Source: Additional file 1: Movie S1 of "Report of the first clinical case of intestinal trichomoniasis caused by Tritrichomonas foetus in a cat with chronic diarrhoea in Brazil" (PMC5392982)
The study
The authors examine a seven-month-old male domestic shorthair kitten in São Paulo, Brazil, with long-lasting large-bowel diarrhoea. They use faecal flotation, direct microscopy, PCR and DNA sequencing to look for intestinal parasites.

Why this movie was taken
It is part of the direct microscopic examination. Fresh faeces obtained by colon flush were suspended in an equal volume of saline (0.85%) and viewed under a cover slip. The caption names the organisms as Tritrichomonas foetus trophozoites; the paper gives their length as about 10 to 20 µm. The movie is a single light-microscope view with no stain or fluorescent marker mentioned, so colours carry no information. Other faecal material may be in view. The examination used 200X and 400X; which applies here is not stated. There is no printed clock or scale bar, and the frame interval is not given. The file has 1290 frames.

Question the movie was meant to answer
What do the live trophozoites look like, and how do they behave in the fresh preparation?

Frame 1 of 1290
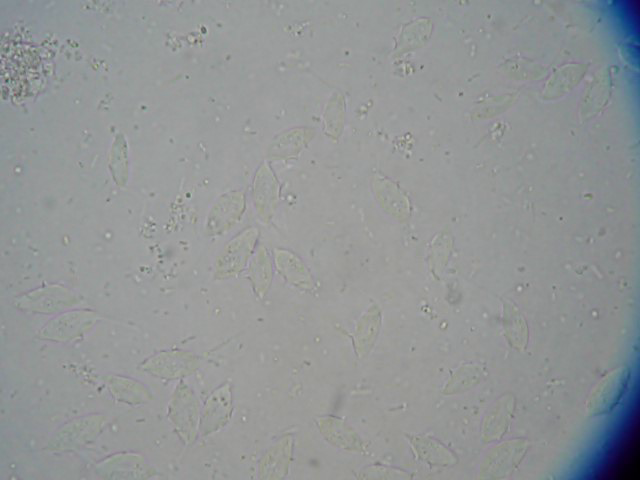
The organism here is *Tritrichomonas foetus*, a single-celled flagellate that in cats lives on the surface and in the crypts of the large bowel. From other work, each trophozoite swims with three beating anterior flagella, while a fourth runs backward along the edge of an undulating membrane, rolls the body and ends in a free tip (PMC8630684). A stiff microtubule rod, the axostyle, runs lengthwise and projects as the tail spike. Trophozoites feed on bacteria and dissolved nutrients, make energy anaerobically in hydrogenosomes and divide by binary fission, or by multiple fission under stress (PMC10100903). Stress can also turn them into pseudocysts, and true cysts have now been reported (PMC13332039), but only trophozoites swim with beating flagella, so fresh, wet faeces are needed to see them behave; the movie tests whether they are alive and how they move.

The infection looks heavy, with roughly thirty trophozoites in this one field, scattered singly and in loose groups among small particles and rods, probably bacteria, and faecal clumps. The cells keep a spindle or lemon shape with tapered ends, as expected of intact cells braced by an axostyle, rather than rounding up as stressed trichomonads often do. Internal granules may be hydrogenosomes or food vacuoles. Some bear fine threads or short projections, probably flagella or axostyle tips, but too faint to count. A single frame cannot show whether they are swimming, and the groups could be chance crowding, adhesion or recent division.

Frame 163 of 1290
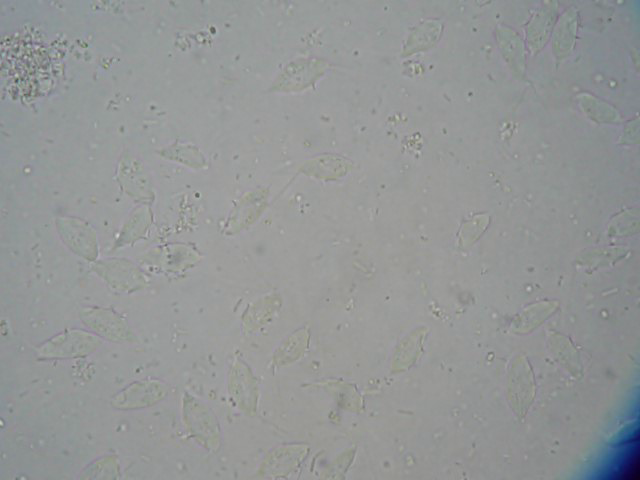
The trophozoites are alive and swimming under their own power. Nearly every cell has changed place or heading, while the large faecal clump and most small particles have stayed almost where they were, so bulk flow of the saline or a shift of the view cannot account for it. The flagella and undulating membrane are probably supplying the thrust, although their beat cannot be followed here. One cell is a striking exception: with its tapered end beside a small debris clump near the top, it keeps the same place and tilt throughout while its edge goes on changing shape, so it is probably alive but anchored. Near one crowd of cells, a small bright particle has been carried away from its debris clump while its neighbours stayed put, probably pushed by a passing body or by the flow its flagella create.

The central cluster has dispersed and other cells have come together elsewhere, which favours chance encounters or brief contact over firm adhesion for these groups. The cells keep their tapered shape as they turn, fitting a body stiffened by the axostyle. One now shows a thread about a body length long, probably a flagellum. No division is evident.

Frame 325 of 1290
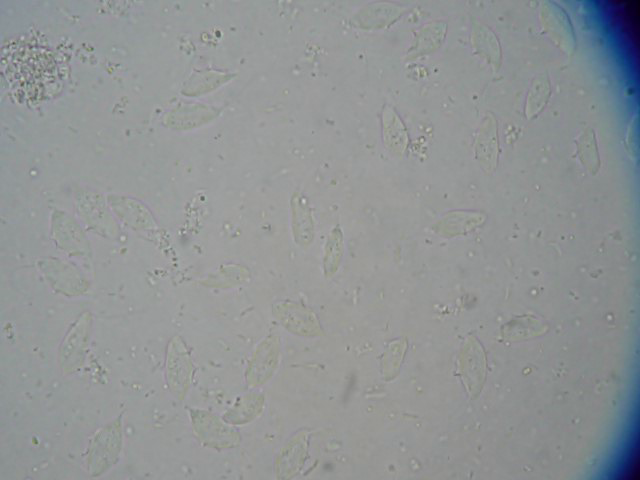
The trophozoites keep swimming with no shared direction, and no cell has visibly rounded up or divided. This suggests that the saline preparation is still supporting them. Cells wander and turn rather than travel straight: two that met beside a small debris clump soon parted, while another nearby seemed to drift and pivot with little net travel. Brief meetings like this weaken firm adhesion as the general cause of the groups. A few cells hardly travel at all, however. The one beside the small clump near the top still holds its place, and in the lower-left crowd a broad cell keeps its dark, pointed tip almost at one spot while its body flexes and pivots and neighbours come and go; it is probably anchored by that tip, which may be the axostyle end.

Several cells now show one fairly smooth side and one scalloped side, probably crests of the undulating membrane, whose waves would add thrust and help roll the body. Its beat still cannot be followed. One cell briefly showed a long fine thread from its tip, probably a flagellum.

Loose debris beside the left-hand crowd has been rearranged, while the large clump has barely moved, so swimmers probably stir it locally. The encroaching dark rim is optical and may hide cells, so it does not show that they left.

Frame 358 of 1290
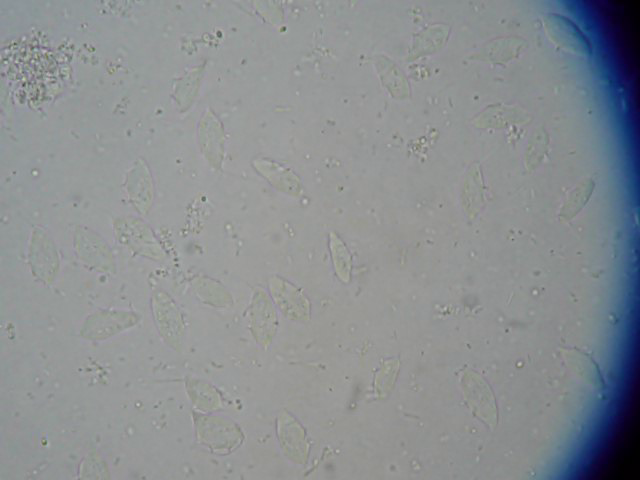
The trophozoites are swimming at very unequal rates within the same fluid, so the differences come from each cell's own propulsion or contacts. Near the dark rim, one cell advances about one and a half body lengths away from a dark streak, which stays behind and so is debris, not part of it. Its heading swings back and forth on the way, probably the wobble produced by uneven flagellar beating and body rolling. Its larger neighbour shifts only about half a length while tilting, perhaps slowed by contact with the glass.

Two separate cells at the centre converge and lie side by side, so this new pair comes from an encounter, not fission, while another close pair parts. A lower pair stays close as one cell slides across the other; lasting contact is possible there, although slow motion would look similar. The upper partner now bears a long thread, probably a flagellum. No cell rounds up or divides.

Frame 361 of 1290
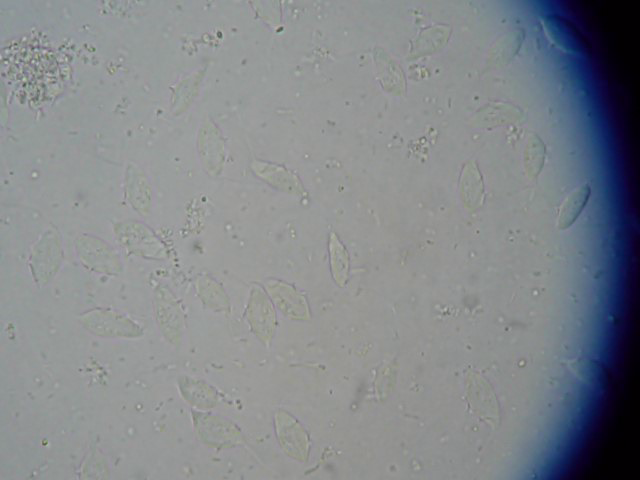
The trophozoites mostly roll, flex and pivot over this very short step, with little forward travel. Nearby debris holds still, so these are the cells' own movements. Beside the small clump, one cell's pinched, wavy upper edge becomes a smooth arch, while its neighbour shifts by less than a quarter of a body length and presents a broader, crescent-shaped profile. The cell below them also looks fuller. Outlines changing this fast fit a body rolling on its long axis, with waves passing along the undulating membrane, although bending or a change in depth could contribute. Above them, another cell swings from nearly horizontal to steeply tilted, probably through uneven flagellar thrust.

The central pair remains side by side, too briefly to show adhesion. The long thread on the lower pair's upper cell is no longer clear, as expected if a moving flagellum left focus. The cell by the rim appears darker only because the optical shadow has moved inward.

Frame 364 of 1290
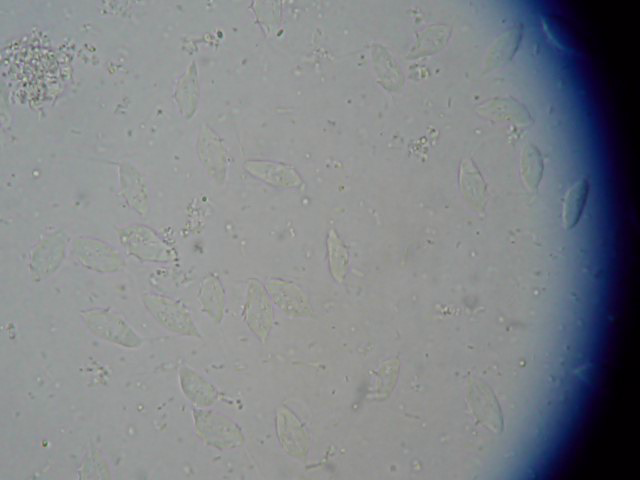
The trophozoites still mostly reorient rather than travel: several swing their long axis while nearby debris stays fixed, so flagellar thrust acting off the body axis is probably turning them. In the left-hand crowd, one cell tips from nearly upright to a diagonal and another from almost horizontal to a steeper slant, while a slimmer neighbour narrows and straightens, probably by rolling. The cell near the large clump also becomes more upright with little net displacement.

The clearest hint of the propulsive machinery is on the lower-right cell. Its smooth side barely alters, but the bumps along its opposite edge change spacing and prominence while the body slips only about a tenth of its length. This strengthens the undulating-membrane reading, though wave direction cannot be told. A left-hand cell now shows a fine thread at its tip, probably a flagellum.

The central pair stays together, still too briefly to prove adhesion. The lower rim cell is largely hidden by the advancing shadow, so its loss is not evidence of departure.

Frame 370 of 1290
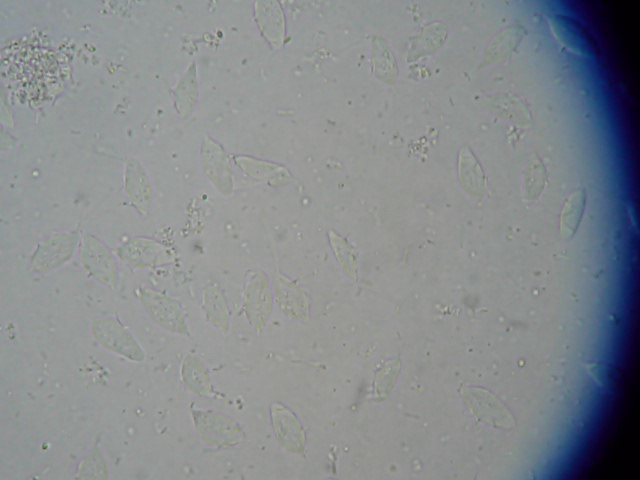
The trophozoites keep pivoting and rolling nearly in place. A cell just inside the dark rim gives the best sign yet of rolling: its outline is smooth at first, then scalloped on the side away from the rim, then broader with small bumps on the rim-facing side. The undulating membrane probably swings across the body as it turns, although a passing wave or a change in depth could contribute. The lower-right cell tilts toward horizontal by roughly 20 degrees with little travel.

New contacts come from swimming. A cell above centre slides back until its narrow tip reaches a neighbour, and two left-hand cells swing until their tips meet. In the central pair, one partner turns more upright and a narrow gap appears, which argues against firm adhesion there. The fine thread on a left-hand cell changes angle, as expected of a beating flagellum.

The shadow has retreated, exposing more of an upper rim cell that it had been hiding.

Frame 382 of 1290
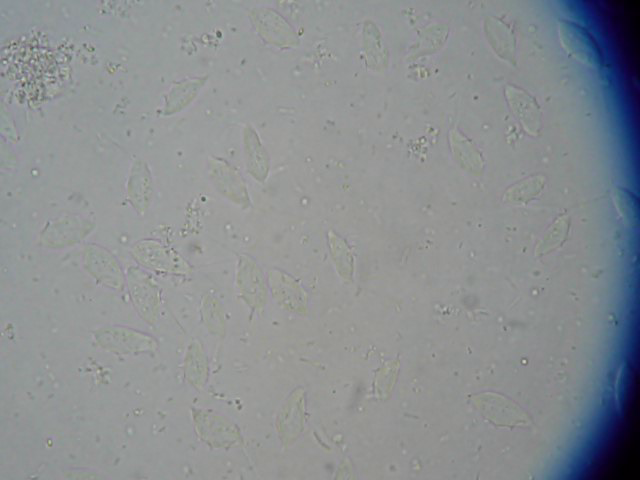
The trophozoites keep turning on the spot, but several now add short advances, and some of the turns prove to be rocking. The lower-right cell levels out, then tips partway back, ending only about a quarter-length from its start. Its lower edge stays bumpy while its outline alternates between blunt and tapered, fitting a body that rolls as uneven flagellar thrust rocks it.

Right of centre, a cell swings toward horizontal and partly back while moving about half a length. A fine thread extends from its leading tip, probably an anterior flagellum pulling it forward. The neighbouring cell turns from nearly upright to nearly horizontal with little travel, and the cell by the rim moves inward about half a length as its smooth outline becomes bumpy.

Above centre, one partner of the tip-to-tip pair swings steadily from nearly horizontal to nearly upright, ending that contact and again favouring chance encounters. The central pair stays close but separated by a gap.

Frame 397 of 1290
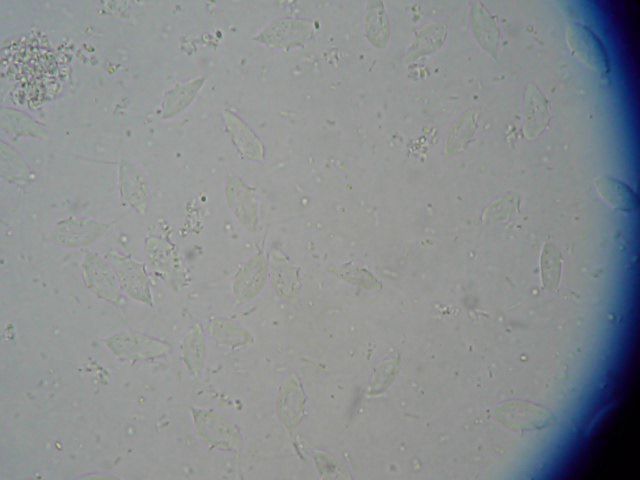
The trophozoites combine slow advances with rocking, and one cell gives a better view of how the two are linked. Near the dark rim, a tilted cell swings through upright and slightly beyond, then returns to nearly upright while advancing a little over half a body length. A fine thread at its leading tip changes shape and then becomes hard to follow; this is probably one or more anterior flagella, pulling the cell forward as uneven strokes rock it. Its outline goes from ragged to mostly smooth with one small side point, fitting a roll of the body and undulating membrane.

The lower-right cell levels out and slips forward about a third of its length, its lower edge still bumpy. Right of the central pair, a cell turns from steep to shallow, mostly late in the interval.

The central pair draws together again near their upper tips, so repeated or weak contact remains possible. Above them, two neighbours slide from side by side to nearly end to end, as independent swimmers would.

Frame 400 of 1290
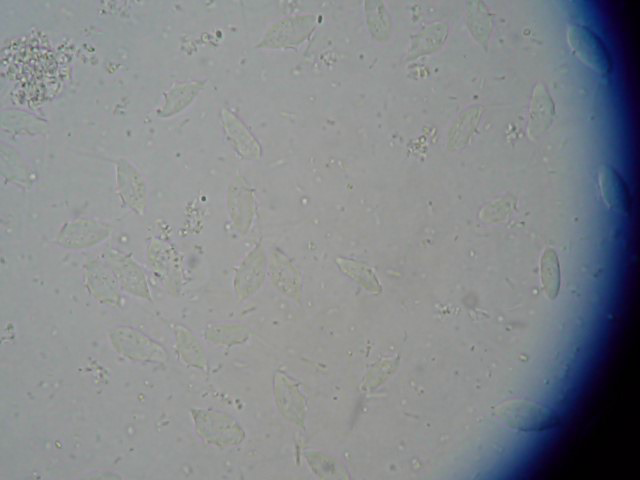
The trophozoites mainly roll and pivot in place, and neighbours go through opposite changes of outline at the same time. The upright cell near the dark rim loses its small side point and becomes a slim, smooth ellipse while slipping only about a seventh of its length, and a left-hand cell goes from ragged to a clean spindle. Below the large faecal clump, another cell does the reverse, its upper edge turning scalloped. A focus shift across the whole field would not easily produce both, so each cell is probably rolling its undulating membrane in and out of profile. The inward-moving shadow also sharpens the rim cells' edges.

Turning continues too. A cell deeper in the rim swings from diagonal to nearly upright, and one below the left-hand crowd tips from nearly horizontal to diagonal, probably through uneven flagellar thrust. In the central pair, the right partner lengthens into a slimmer profile beside its neighbour, so their closeness does not stop it from moving independently.

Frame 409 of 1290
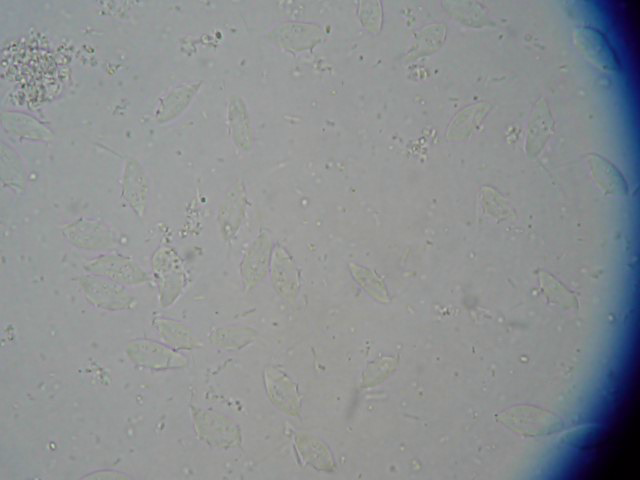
The trophozoites keep turning more than they travel. The upright cell by the dark rim stays almost upright at first, then tips quickly to a diagonal and keeps tilting more slowly, drifting only about a third of its length. A small particle right beside it does not move, so the cell itself, not local fluid drift, is turning, probably through uneven flagellar thrust. Its outline stays smooth through the fast swing, and only afterward does one side become broader and jagged. Rolling of the undulating membrane into profile can therefore lag behind the swing, though wave passage could look similar.

In the left-hand crowd, two neighbours swing from steep to shallow and end up stacked, while two cells below converge until they touch or overlap in projection. A nearby cell keeps a long thread at its upper tip that steepens in angle, as a moving flagellum would.

The retreating shadow reveals part of another cell beside the lower rim cell, so it need not be a new arrival.

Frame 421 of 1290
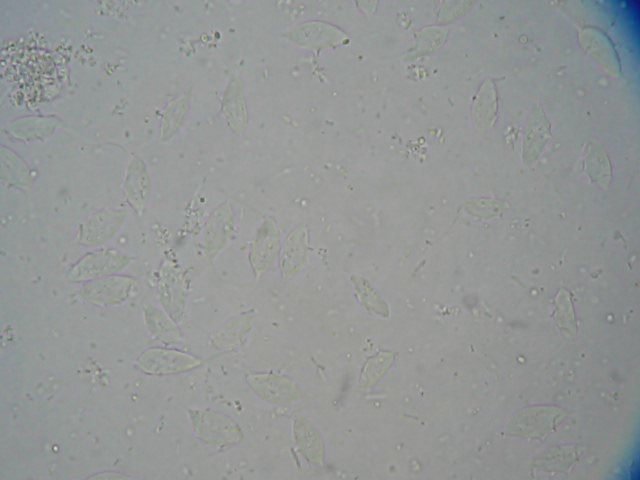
The trophozoites keep rocking and rolling, and the cell near the dark rim now reverses its last swing. It turns from diagonal back to nearly upright, becoming slimmer and smoother, then grows bumpy again on one side once the turn has slowed. The particle beside it stays put while the cell slips nearly half its length. This repeats the earlier order, fitting a body that rolls as uneven flagellar strokes rock it, though a membrane wave could look similar. The lower-right cell tips up, then partly back, as its lower edge becomes notched.

Near the top, a dark particle moves with one cell's tip while nearby debris stays fixed, so the cell is probably pushing or carrying it. Right of centre, a levelling cell shows a long thread, probably a flagellum.

The central pair's right partner reverses its lean, yet the two remain side by side. Their contact is too loose to lock their headings but has outlasted several independent turns, so weak coupling is becoming as plausible there as a chance meeting. Two tip-to-tip cells below do separate. As the shadow retreats, the cell partly hidden at the lower rim appears whole.

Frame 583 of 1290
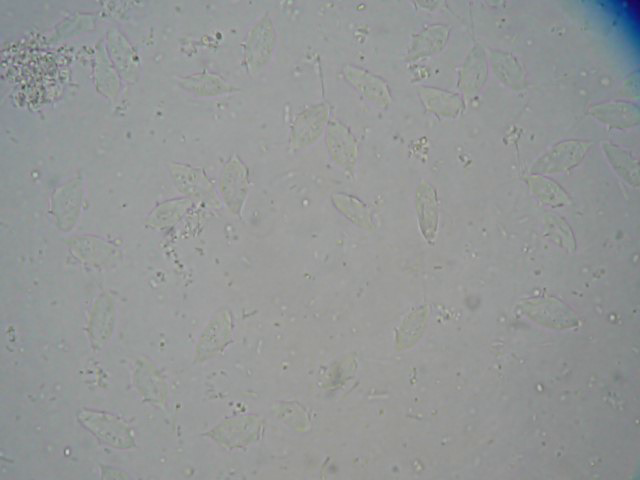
The trophozoites have swum far enough to reshuffle the field, but not every contact is brief. The former central pair stays together throughout: its two cells travel side by side toward the top by about two body lengths, repeatedly leaning apart and together, and a thread, probably an anterior flagellum, at times projects ahead of a leading tip. These cells met as separate swimmers, so they are not fission products; weak adhesion, entangled flagella or shared flow could couple them. Elsewhere the left-hand crowd has thinned, and new loose groups lie near the large faecal clump, at top centre and inside the dark rim. Since the large clump stays put, this mixing comes from swimming.

The clearest link between thread and travel is near the rim. One cell moves inward about a body length with a similarly long thread projecting ahead of its leading tip, so the thread is probably one or more anterior flagella rather than a trailing axostyle spike. Its beat is still unresolved, and the cell becomes hard to follow once it joins others there.

Swimmers probably also stir the faecal material: a small fragment leaves its clump by roughly half a body length while the clump stays, and debris beside the former left-hand crowd is rearranged where cells press against it. Most bodies remain tapered, with no clear division.

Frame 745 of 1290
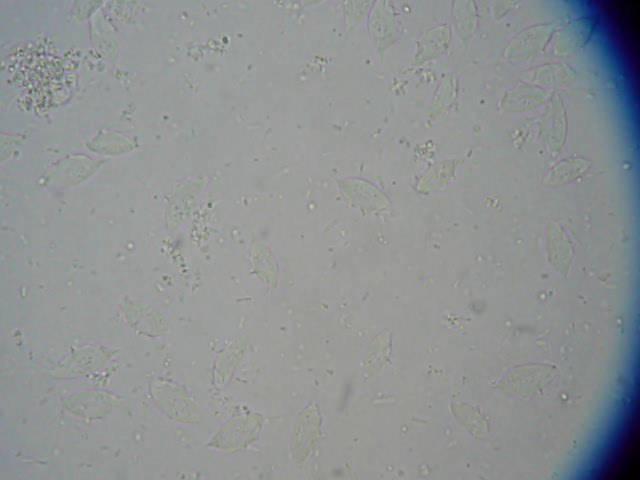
The trophozoites keep mixing by swimming, while the travelling pair stays coupled. Its two cells move side by side for nearly two more body lengths, until they reach the edge of the view. As they pass, a loose debris patch just ahead of one partner is pushed aside by about half a body length, so the paired cells still swim and push effectively.

Single cells take wandering paths. Near the dark rim, what appears to be one cell curves outward, then turns back, covering roughly three body lengths but ending only about one and a half from its start. Uneven flagellar thrust probably bends such paths. From the same group, another cell moves inward, slowly and then faster, by about two lengths. One nearly upright cell lingers beside a debris clump while its neighbours change; this may be weak attachment, feeding or simply slow progress, which the movie cannot separate.

A small ringed particle travels more than a body length among the cells while nearby debris clumps stay put, and the debris by the former left-hand crowd is compacted and then spread as cells press past.

Bodies stay tapered, with no clear division, so motility persists in the saline.

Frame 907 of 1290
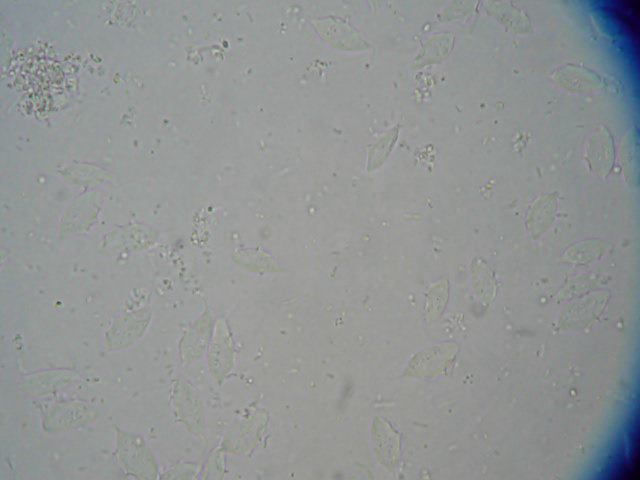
The trophozoites keep exchanging neighbours, and one new group near the dark rim can be watched assembling. What appears to be one nearly upright cell lingers beside the fixed dark streak for much of the interval, its outline broadening and narrowing as if it were rolling. Others swim in, a smaller cell first reaching its upper end, and three cells then lie stacked. The slow cell tilts and shifts toward the rim with them. The group therefore forms by arrival rather than fission, although its closeness at the end could reflect brief contact or weak adhesion. Meanwhile the upper rim group largely disperses; the shadow may hide some of its members.

Several cells cross a small debris clump that stays nearly in place, so they can pass over or under it. Above centre, two neighbouring debris patches end up as one compact clump, probably pushed together by passing bodies.

Most cells remain tapered; a lobed profile in the lower-left crowd could be overlap or rolling. No division is clear.

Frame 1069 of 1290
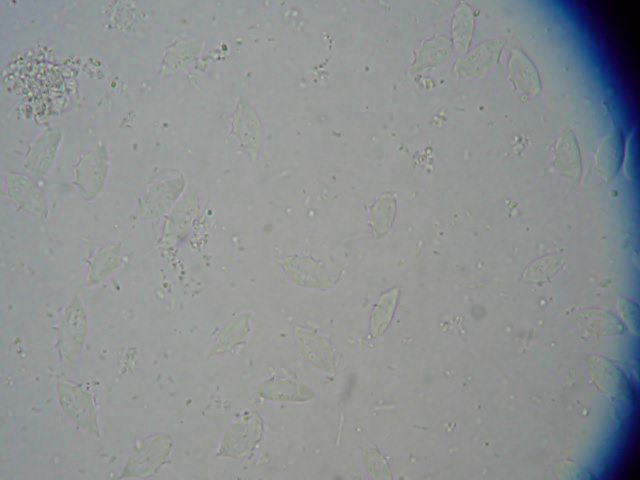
The trophozoites keep breaking and remaking groups, and the three-cell stack by the rim answers the earlier question: it loosens early and its members scatter, so that contact was brief rather than firm. Higher up, what appears to be one pair stays side by side for much of the interval while both cells swing together through several headings, then separates late. Weak adhesion or shared flow could hold them that long. By the end, four cells lie together at the top, but one is the cell that has stayed beside its small debris clump all along; the others swim up to it, so this group too forms by arrival rather than fission.

Speed also varies within a cell. One upper rim cell pivots almost on the spot, then moves inward nearly a body length, probably as its flagellar thrust becomes better aligned with its body.

A small ringed particle beside the pair is shunted inward as a cell tip meets it, then jostled to and fro, while nearby clumps stay put. A debris fragment also slips from its clump late, near the gathering cells. Bodies remain tapered, several still scalloped on one side, and no division is clear.

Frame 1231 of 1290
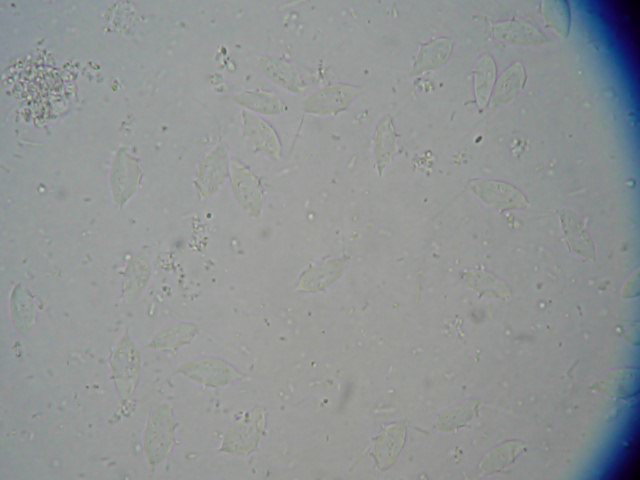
The trophozoites keep trading neighbours, but their mobility differs sharply. The top-centre foursome loosens early. Two of its cells leave as neighbours and travel nearly four body lengths, past a debris clump, with the gap between them narrowing and widening, and they help to form a larger loose group to the left by the end; this again suggests weak coupling or shared flow rather than a fixed bond. The cell beside its debris clump stays behind.

Near the rim, one cell turns through several headings almost on the spot. A second swims up to it late, touches it, and then lies beside it, so this pair arises by arrival, not fission. Below them, what appears to be one cell moves inward about one and a half body lengths, levelling out and then tilting the other way as it passes over or beside a debris clump that stays put.

In contrast, two lower-left neighbours apparently stay near their places throughout, one beside debris, while still changing outline. Weak attachment, feeding or ineffective thrust could each explain this.

A small ringed particle travels about a body length with no visible cell contact, so cell-made flow may carry it, unless it is itself motile. Bodies remain tapered, with no clear division.

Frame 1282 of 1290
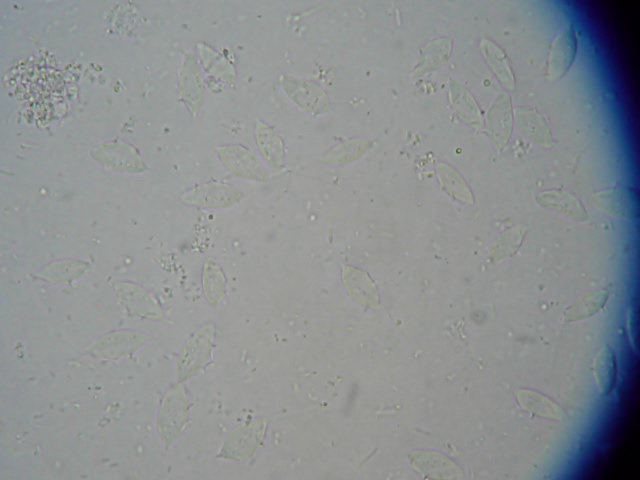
The trophozoites are still motile near the end of the movie, and steady turns and slow advances combine in single cells. The central cell rotates in one direction through about a right angle while shifting less than a body length, and a left-hand cell levels out almost on the spot, as persistent off-axis flagellar thrust would produce. The lower-right cell travels about one and a half lengths toward the rim, fastest late. Its outline alternates between smooth and scalloped, probably as the undulating membrane rolls through profile. Another cell emerges from the shadow and gains speed inward.

The pair near the rim remains close while other cells arrive, forming a loose group, so brief adhesion remains possible. The group left of top centre spreads out.

One broad, angular lower-left cell stays beside its debris, supporting weak attachment or ineffective thrust, although stress is possible. Its slimmer neighbour drifts roughly half a length, so it is not firmly anchored. No division is clear.

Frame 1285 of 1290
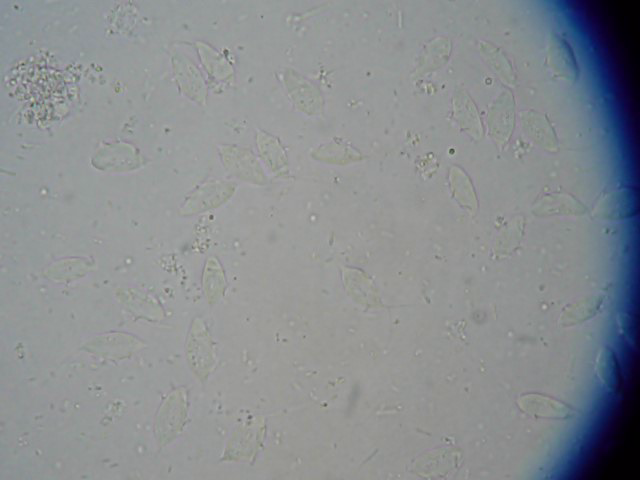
The trophozoites mainly roll and swing in place over this short step, and most cover only a fraction of their length while nearby debris holds still. The lower-right cell turns closer to horizontal with little advance. A fine thread now shows at its rim-facing tip, the end it was travelling toward earlier, so this is probably an anterior flagellum. Above it, another cell keeps nearly the same heading, but its lower edge smooths as small bumps appear on its upper edge. That fits the undulating membrane rolling across the body, though a passing wave could look similar.

The central cell pauses its turn and barely moves, yet a thread about a body length long extends sideways from its lower tip. This is probably a flagellum, so a visible thread need not mean forward travel.

Two lower-left cells that met tip to tip come apart as the upper one swings upright, while an upper-left pair becomes more parallel and closer. The broad, angular cell by its debris hardly changes.

